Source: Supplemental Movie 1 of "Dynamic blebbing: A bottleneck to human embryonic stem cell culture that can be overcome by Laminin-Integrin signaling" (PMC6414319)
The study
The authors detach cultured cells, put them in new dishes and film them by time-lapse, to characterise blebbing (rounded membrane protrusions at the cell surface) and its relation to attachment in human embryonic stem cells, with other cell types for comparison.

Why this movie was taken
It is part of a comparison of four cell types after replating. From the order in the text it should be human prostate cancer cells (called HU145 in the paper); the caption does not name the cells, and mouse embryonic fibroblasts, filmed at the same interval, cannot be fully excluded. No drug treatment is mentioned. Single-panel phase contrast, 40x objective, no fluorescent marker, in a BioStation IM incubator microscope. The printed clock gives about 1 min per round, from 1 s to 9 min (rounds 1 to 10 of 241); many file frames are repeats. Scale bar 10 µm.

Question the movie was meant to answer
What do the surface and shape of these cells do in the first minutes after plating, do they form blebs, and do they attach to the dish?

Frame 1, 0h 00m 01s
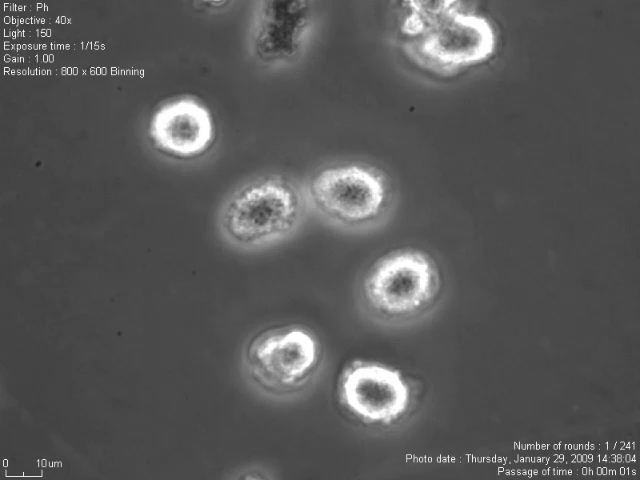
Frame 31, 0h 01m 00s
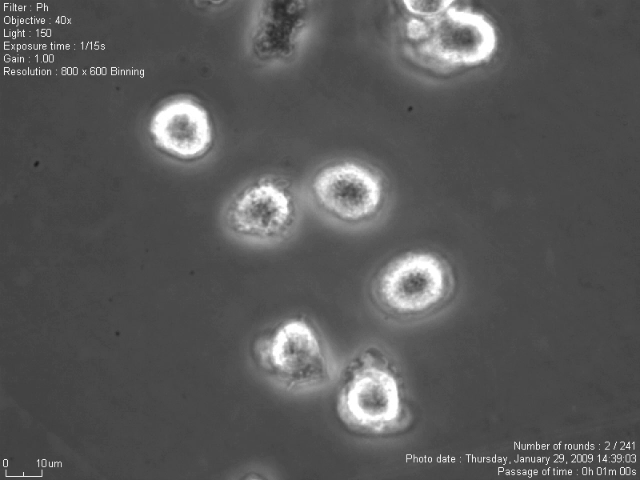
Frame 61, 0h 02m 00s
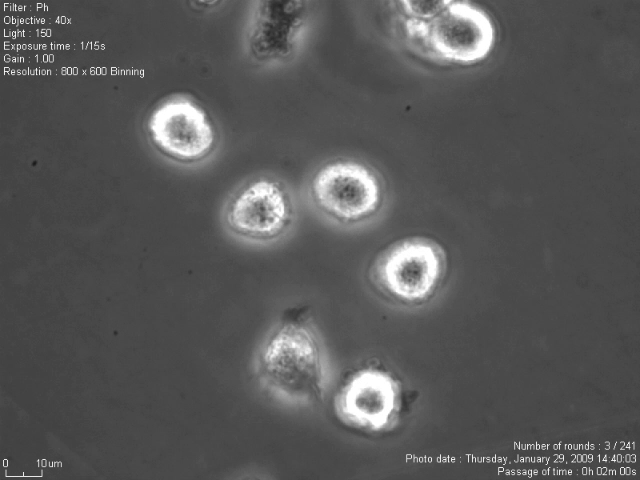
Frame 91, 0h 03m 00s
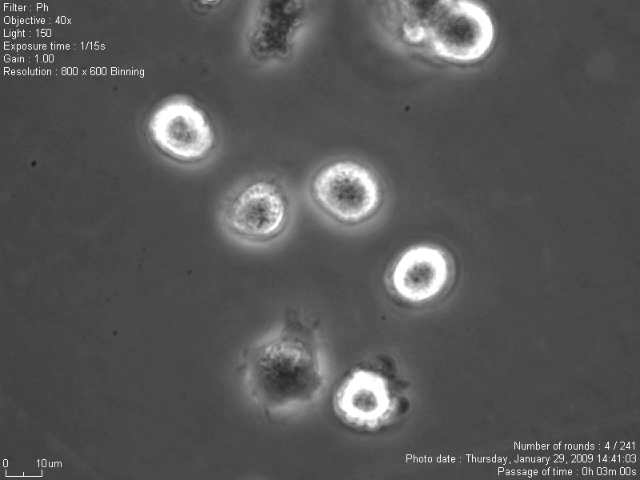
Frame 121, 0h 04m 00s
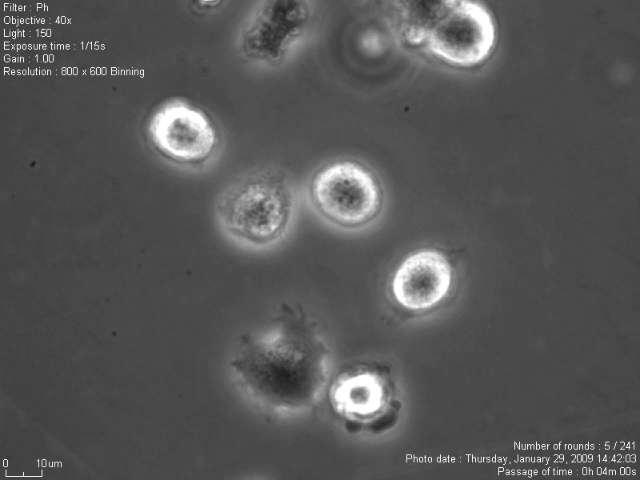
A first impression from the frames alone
Cells appear to compact and round up just before they flatten. Frames: the granular central cell starts dull and wide, becomes brighter and more compact at 1-3 min, then flattens from 4 min. The cell above the lowest one carries a pale flank at 0-2 min, is roundest and brightest at 3 min, and is flat by 5 min. The granular cell's round neighbour also looks rounder and slightly smaller at 5-6 min before dimming at 8-9 min. The notes treat these as separate fluctuations, but three cells at different times show the same order. Inference: a cortical contraction pulse may precede spreading, by resetting the cortex, clearing early blebs or pressing the cell base onto the dish. Established: spreading needs weakening of cortical tension, so a tightening step just before it would be informative. Rolling or a height change could mimic compaction.

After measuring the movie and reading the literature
Some settling cells round up before they flatten
In 5 of 7 freshly plated cells that could be measured across two movies, the bright cell body became smaller before the cell flattened, but the timing differed between the movies, two cells flattened without it and some cells that stayed round shrank too, so it is more likely the end of ordinary blebbing than a special contraction step.

Cells newly placed in a dish are round and often still blebbing from detachment. The first reader saw three cells tighten before flattening and proposed a preparatory contraction of the cortex. The tests that could show a contraction (myosin reporter, imaging of the base, seconds sampling, myosin drug in these cells) cannot be run on these files.

Part of the observation is real. Only ten distinct images exist, one per minute; neither background nor sharpness of static debris changes in a way that would create it. The granular cell's bright body shrinks by 11%, rounds and brightens before a lamella appears at 4 min. The cell above the lowest is smallest and brightest at 2-3 min and flattening at 5 min, but a pale shell persists and the cell shifts about 3 um, so the whole cell need not have shrunk. The third cell rounds, with only a 2% dip. A fourth, upper-left, enlarges before flattening. Thus 2 of 4 testable flatteners compact, and none is still shrinking in its last round image. The lowest cell's body shrinks by over half yet stays tall.

Movie 3, by its interval mouse embryonic stem cells, gives the strongest support for the idea and speaks against my preferred reading: 3 of 3 measured flatteners shrink in the last step, by 7, 20 and 10%, while clean steps in three round cells there never exceed 6.5%. Caution is needed: two cells have only two round images, the 7% case is marginal, sampling is 2 min, the comparison was made after the fact, and a fringe or lamella already surrounds the compact bodies. In Movie 2 and the main movie, steps of about 10% or more do occur in cells that stay tall. Over the whole window five round cells lose 4-21%, though these might spread later.

The account I favour is inference: blebs retract, the body nears a sphere and glows more, then adhesion and lamella growth flatten it, with rolling and halo optics adding to it. A required contraction is unlikely: in the source blebbistatin abolishes blebbing yet slightly speeds attachment of human embryonic stem cells, and in Vero fibroblasts myosin inhibitors do not shorten the stage before spreading. Neither was done on these cells.

The paper states that cells bleb, stop and spread; Fig. 1 plots percentages only. Blebbing before fast spreading is established in fibroblasts. What remains is a small lead: the timing in three Movie 3 cells.

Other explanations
1. Rolling, height change or phase-halo optics imitating shrinkage. For: the cell above the lowest moves 11 px and keeps a pale shell; bodies saturate the 8-bit scale; in Movie 3 a fringe or lamella is already visible around the compact body, so the bright part may narrow because material or contrast passes to the lamella. Against: circularity changes too, and Movie 3's large cell shrinks over three rounds. About 25%.
2. Cortical contraction pulse that prepares spreading (first reader). For: 3 of 3 in Movie 3, 2 of 4 in the main movie. Against: two cells flatten without it; the main movie's minima are followed by 4.6% and 15% regrowth before flattening; blebbistatin slightly speeds hESC attachment in the source; myosin inhibitors neither shorten the pre-spreading stage nor speed radial spreading in Vero fibroblasts. Needed tests (myosin reporter, base imaging, seconds sampling, drug in these cells, the other 231 rounds) cannot be run on these files. About 13%.
3. Coincidence of area fluctuation with onset in few cells at 1-2 min sampling. About 7%.

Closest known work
Nearest: PMC2581916 (opened, passages read). Spreading fibroblasts go through an early phase of periodic non-apoptotic blebbing, then continuous protrusion; Rho-kinase inhibition removes the blebs. Same: blebbing then spreading. Differs: edge velocities, with no whole-body area minimum in the passages read.
PMC6310885 (opened, passages read): Vero, MEF, 3T3 and cancer cells aligned to spreading onset; blebbing, nearly round early stage, then fast spreading; blebbistatin and Y-27632 remove blebbing without shortening that stage. No contraction before spreading in the passages read.
PMC6414319 (source, opened): blebbing stops, then attachment.
PMC4807848 (abstract opening only): excess surface of rounded cells stored in bleb-like protrusions.
Left as possibly new: only the timing of bright-body shrinkage just before flattening, 3 of 3 cells in Movie 3.

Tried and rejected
Steepest-edge outline and fixed thresholds: unreliable once cells dim; kept only for mean grey of the lower-left cell. Outer-shell tracing: too few rays. Speck-based stage drift: tracker jumped, not used. First seeds in Movies 2 and 3 were offset by the sheet header; redone in a check, except the well-placed round-2 outline of the large Movie 3 cell. Two Movie 3 control outlines spilled off the cell (upper-right control round 3, 2404 px, omitted; middle control round 7, 2126 px). Movie 2 left cell (outline switches) and right cell (cut by frame) not counted; Movie 2 bottom cell falls 22% (2916 to 2262) before flattening, but its brightness peaks two rounds earlier, so it is mixed. Paired cells lost tracking. My first draft said round cells shrink as much as flatteners; this holds for totals over the whole window but not step for step in Movie 3, and was narrowed.

